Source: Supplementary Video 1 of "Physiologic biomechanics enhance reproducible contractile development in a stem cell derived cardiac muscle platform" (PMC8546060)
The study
The authors plate purified heart muscle cells made from human pluripotent stem cells (hPSC-CMs) onto soft surfaces printed with rectangles of fibronectin, a protein cells adhere to. The aim is to build arrays of small, separate muscle strips ("2DMBs"), ideally 6-12 cells each, and to study how they contract and develop.

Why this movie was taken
It belongs to initial testing of the surface material. Here the surface is a micropatterned hydrogel (polyacrylamide, 8.7 kPa in the methods), not the silicone elastomer (PDMS) also used in the study. The cells are filmed 48 hours after replating. It is a single transmitted-light view of many pattern sites, with no fluorescent marker. The design is 308 × 45 µm rectangles, 240 µm apart along the long axis and 80 µm apart along the short axis; in the frames the long axis appears to run left to right. No drug treatment is mentioned. The exact cell line, magnification, frame interval and movie length are not stated, and no clock or scale bar is visible.

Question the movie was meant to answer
What state are the cells in on the hydrogel patterns at this time, and how do they sit and move on them?

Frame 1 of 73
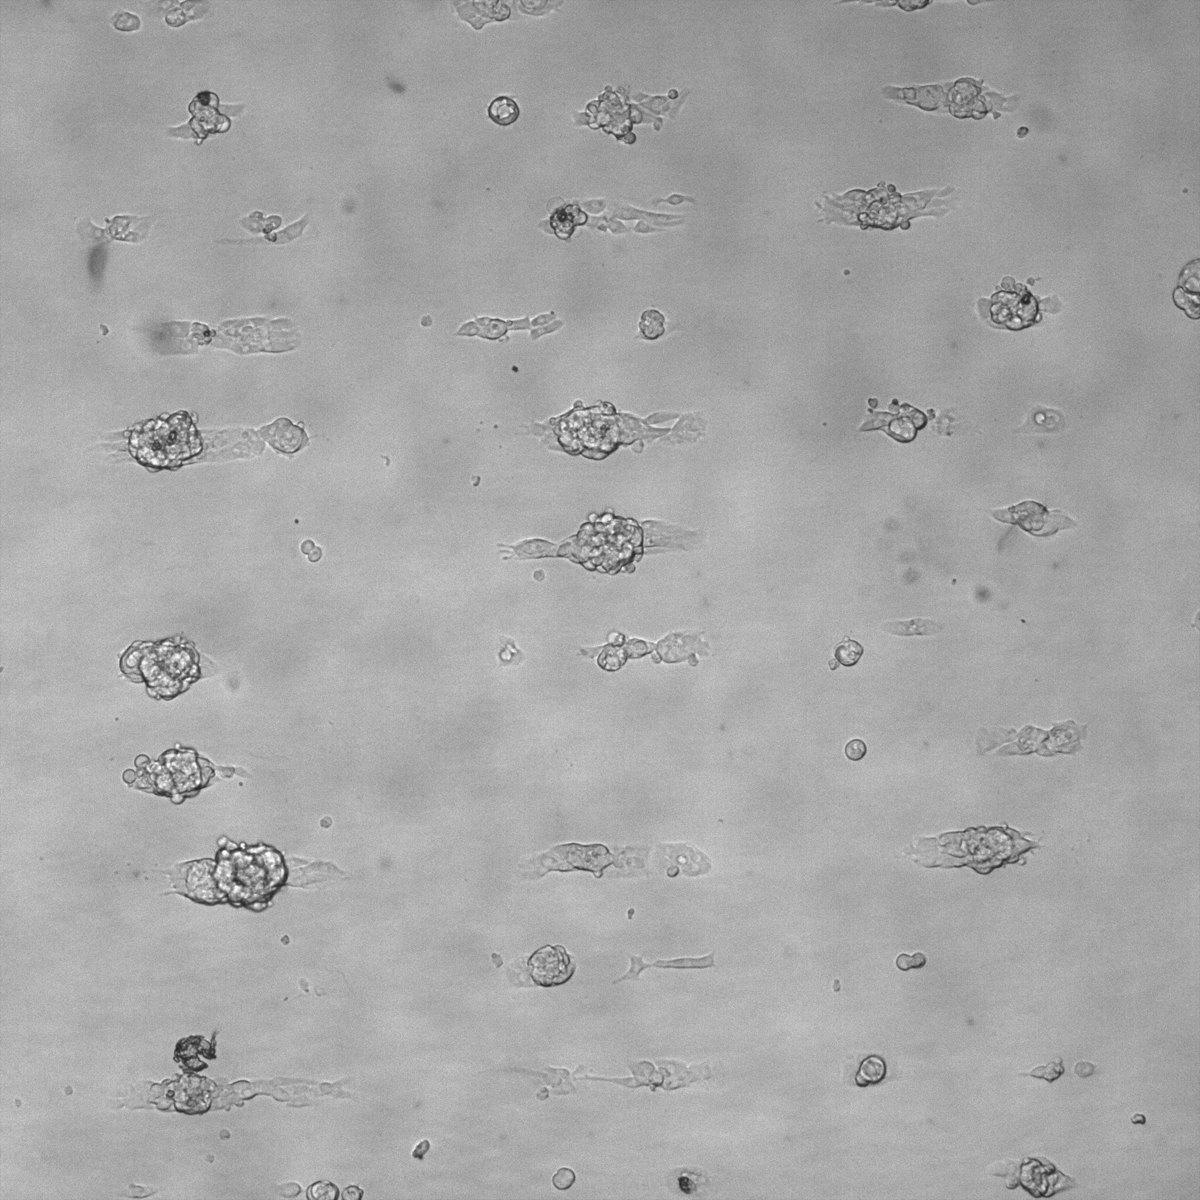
Human stem cell-derived heart muscle cells are held here by a contest between adhesion to the surface and the pull they exert on it and on one another. Integrins grip the printed fibronectin, while the bare polyacrylamide between rectangles offers little to hold. In other work, cadherin junctions join neighbouring cardiomyocytes mechanically, gap junctions couple them electrically, and a long, narrow footprint aligns their myofibrils so that each calcium-triggered contraction shortens the strip along its length. At 8.7 kPa the gel is about as compliant as healthy heart matrix, near 10 kPa (PMC10298477), so beating cells should be able to deform it.

Forty-eight hours after replating, the cells have found the pattern but few have made even strips. Some spread thinly along the long axis, with tapered or finger-like ends. At many sites, though, cells sit in thick, lobed clusters from which only a few flattened cells extend. The authors' description says cells attach and assemble first, then peel off the hydrogel as contractile force grows during these two days, so the clusters are probably strips that have partly pulled loose, although some cells may have landed already clumped. Other sites hold one or two rounded, poorly spread cells or none. A few dark, shrunken bodies are probably dead. Whether the muscle beats cannot be judged from one still frame.

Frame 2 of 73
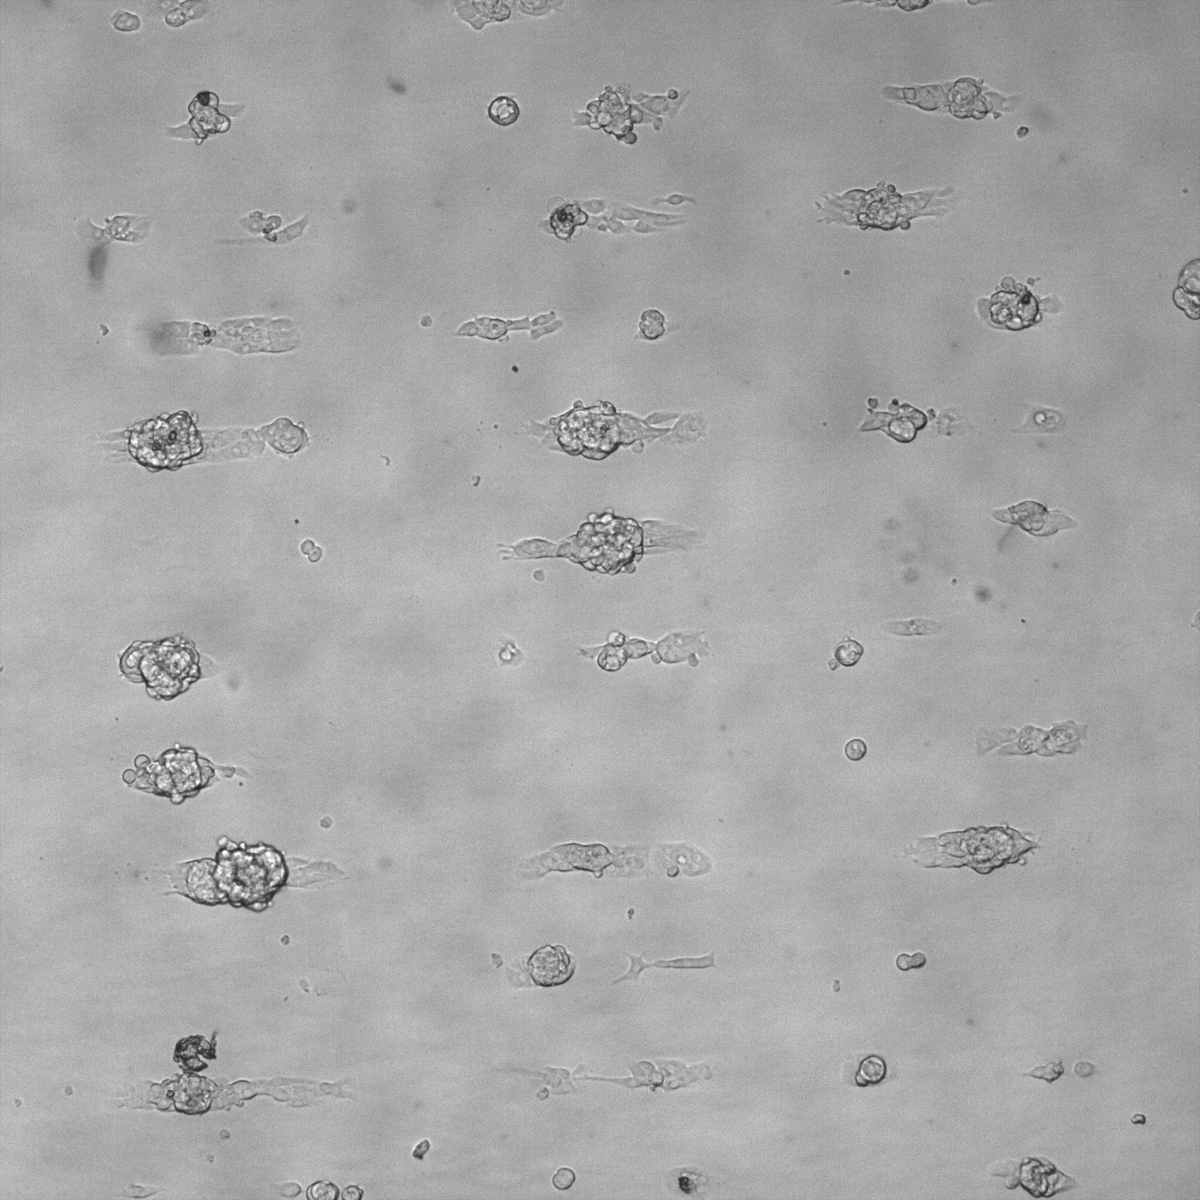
The heart muscle is beating, and different sites are at different points in the cycle. In the uppermost complete cluster of the middle column, the core slides about 0.6 µm along the rectangle while the flank at its other end slides about 0.4 µm to meet it, which is shortening. The lobe of the largest left-column aggregate is also being drawn in. Elsewhere the muscle is letting go: the fingered cell beside the mid-field cluster slips outward by about 0.2 µm, and the tip of the large spindle-shaped group in the right column moves out by about 0.5 µm.

These movements are too small to see easily by eye, but other sites, such as the aggregate bridged to a rounded neighbour, stay put to within 0.1 µm over the same interval, so stage drift cannot produce them. Sarcomere shortening at one site and elastic recoil of cells and gel at another explains the opposite directions. Nothing spreads, detaches or joins a neighbour. One frame step therefore covers only a small part of a beat.

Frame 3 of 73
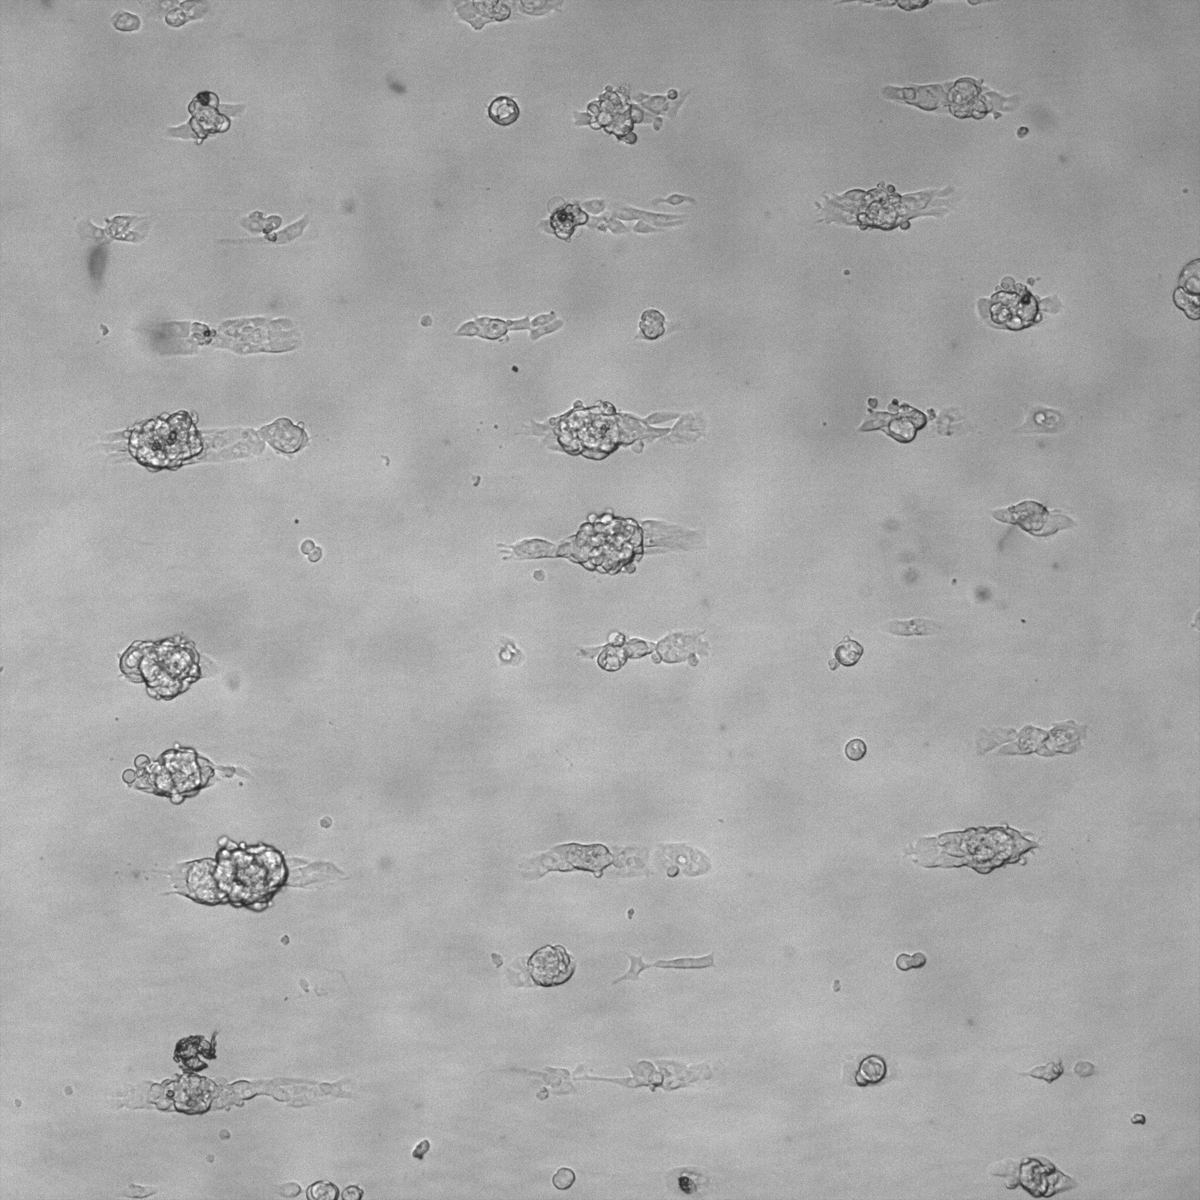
Each site continues the stroke it was making. The uppermost complete cluster of the middle column shortens further, with its core and opposite flank closing by another 0.6 and 0.3 µm, and the largest left-column aggregate keeps pulling in the lobe beside it. The fingered cell and the spindle-shaped group on the right keep lengthening. Contraction at one rectangle while another relaxes indicates separate pacemaking at each site, as expected where no junctions cross the bare gel.

Many other groups, including the aggregate with almost no flanking cells and the one bridged to a rounded neighbour, stay still and look relaxed for now. That is unsurprising: single iPSC-derived cardiomyocytes in other work beat about 0.8 times a second, with each contraction lasting about 0.26 s at half height (PMC3356329), so most of the cycle is rest. No adhesion or junction visibly gives way under the pull.

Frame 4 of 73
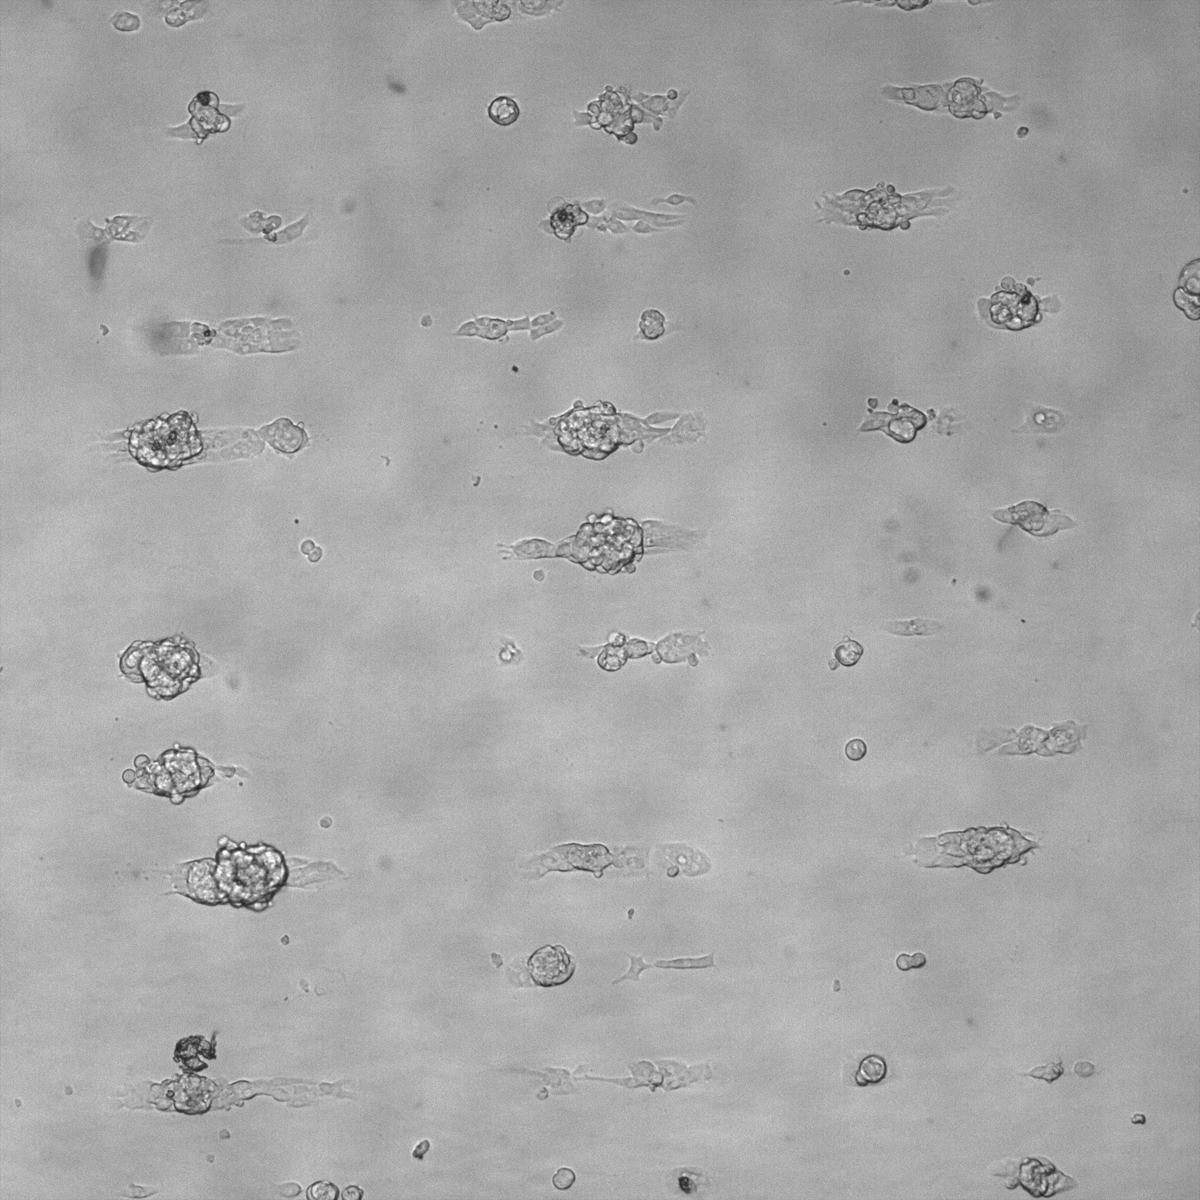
The two opposite movements now show their shape. Since the first frame, the core of the uppermost complete middle-column cluster has travelled about 1.5 µm and its far flank about 0.9 µm toward it, and the step between frames is getting smaller, so this contraction is nearing its peak. The lobe of the largest left-column aggregate has come in by about 1.2 µm. The fingered cell beside the mid-field cluster has meanwhile returned outward by about 0.9 µm, dragging its narrow neck with it, and the strip with a dark cell at its end has begun its own contraction.

A thin flanking cell is therefore carried by its cluster's beat and still keeps its fingers on the fibronectin, which suggests that the adhesions and the soft gel stretch rather than slip. The slender cell with a forked end near the small round cluster hardly moves and may be weakly contractile or not a cardiomyocyte. Nothing spreads or rearranges on this timescale.

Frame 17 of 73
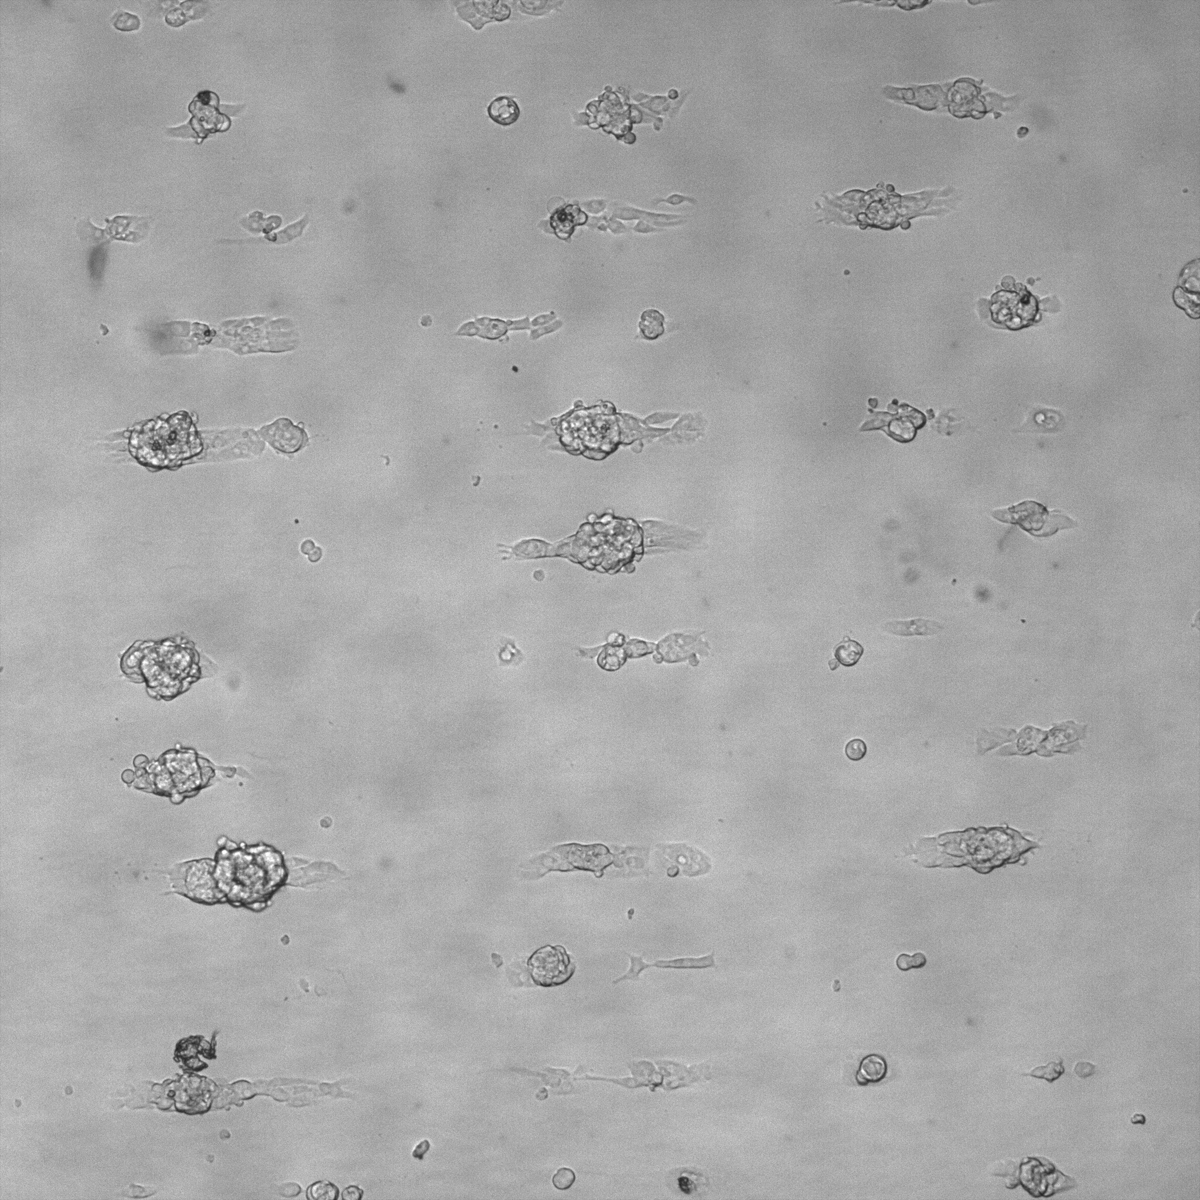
A fresh set of sites beats while the earlier ones relax. The uppermost middle-column cluster has lengthened back by about 1.6 µm, and the lobe of the largest left-column aggregate has returned by about 2 µm. The mid-field aggregate with several cells trailing from it then contracted from about frame 12: its two ends closed by about 3.5 µm over some 175 µm, roughly 2%, within three or four frames, and by frame 17 it is letting go more slowly. Fast shortening followed by slower return is the usual time course of a cardiac twitch.

The aggregate with almost no flanking cells also beats in this interval, and at its height its whole body swings about 1.4 µm along the rectangle. With little spread muscle to hold both ends, it moves mostly as a unit. The isolated round cell near the top of the middle column contracts too, so its roundness reflects poor spreading rather than death. At frame 17 a little over a third of the measured sites are contracted. No site has shifted its footing.

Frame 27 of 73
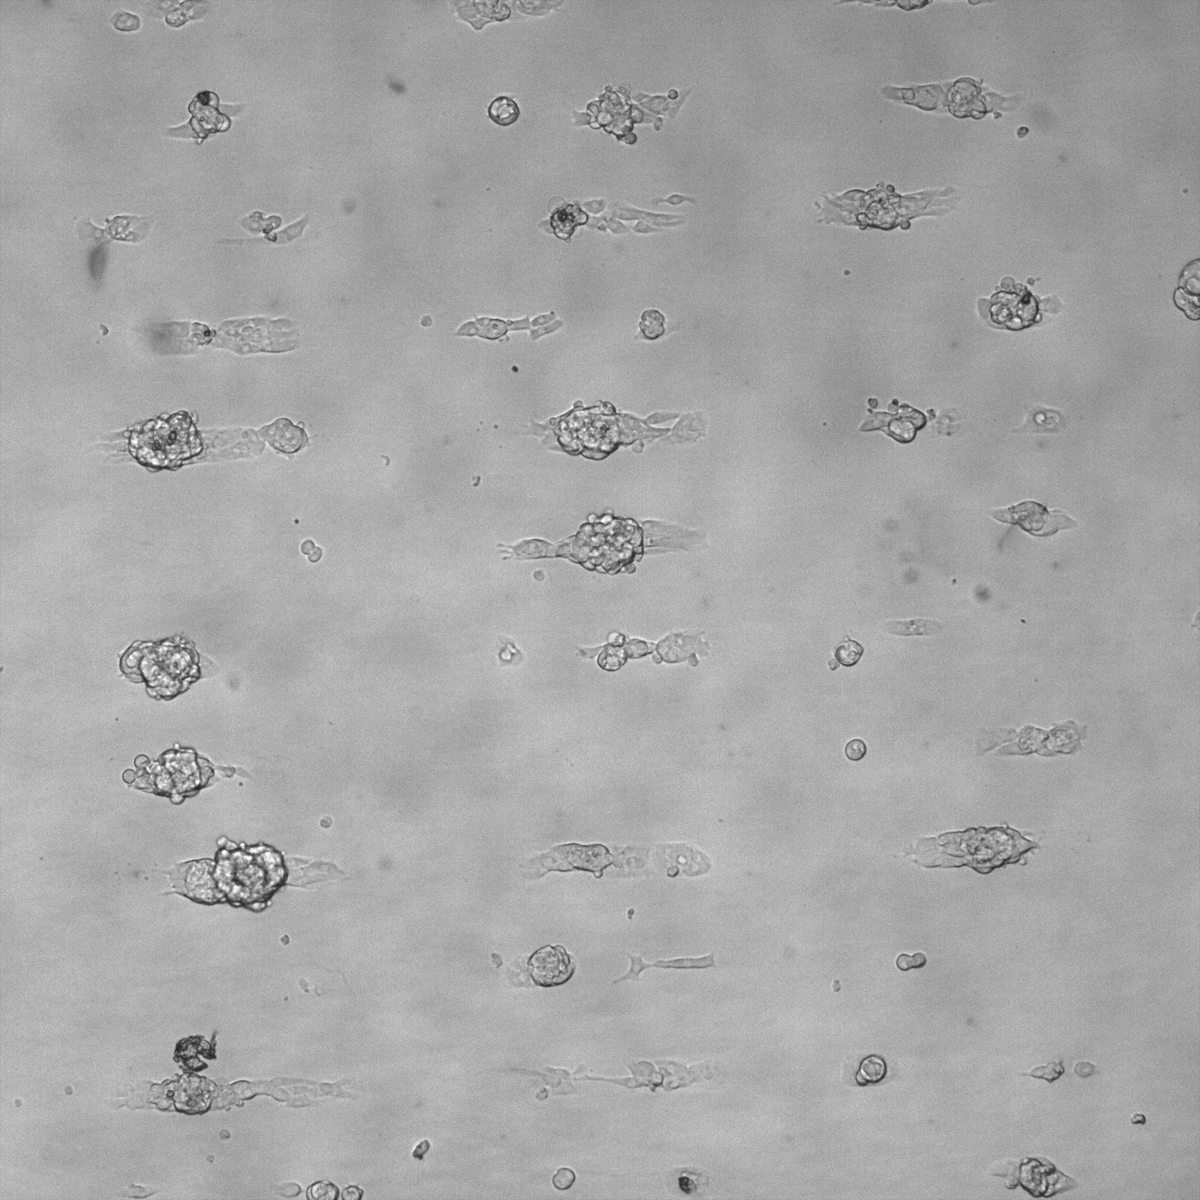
Cells that touch beat together, while separate sites keep their own time. From about frame 18 to 25 the uppermost large left-column aggregate and its rounded neighbour move toward one another, closing by about 2.4 µm, and they start within the same frame. The bridge between them must carry force and probably the electrical signal as well, although a passive tug could explain part of the neighbour's movement. A few frames later the mid-field cluster contracts with its fingered cell, and their ends close by about 3 µm.

Most of these sites have relaxed again by frame 27, when only about one in eight of the measured sites is contracted. Among the exceptions are the strip with a dark cell at its end, now at its peak, and the uppermost complete middle-column cluster, lengthening after a second beat. That second beat started about 19 frames after its first, and the strip's about 22 frames after its first, so neighbouring rectangles do not share a pacemaker. Each pull is followed by recoil, with no detachment or merging.

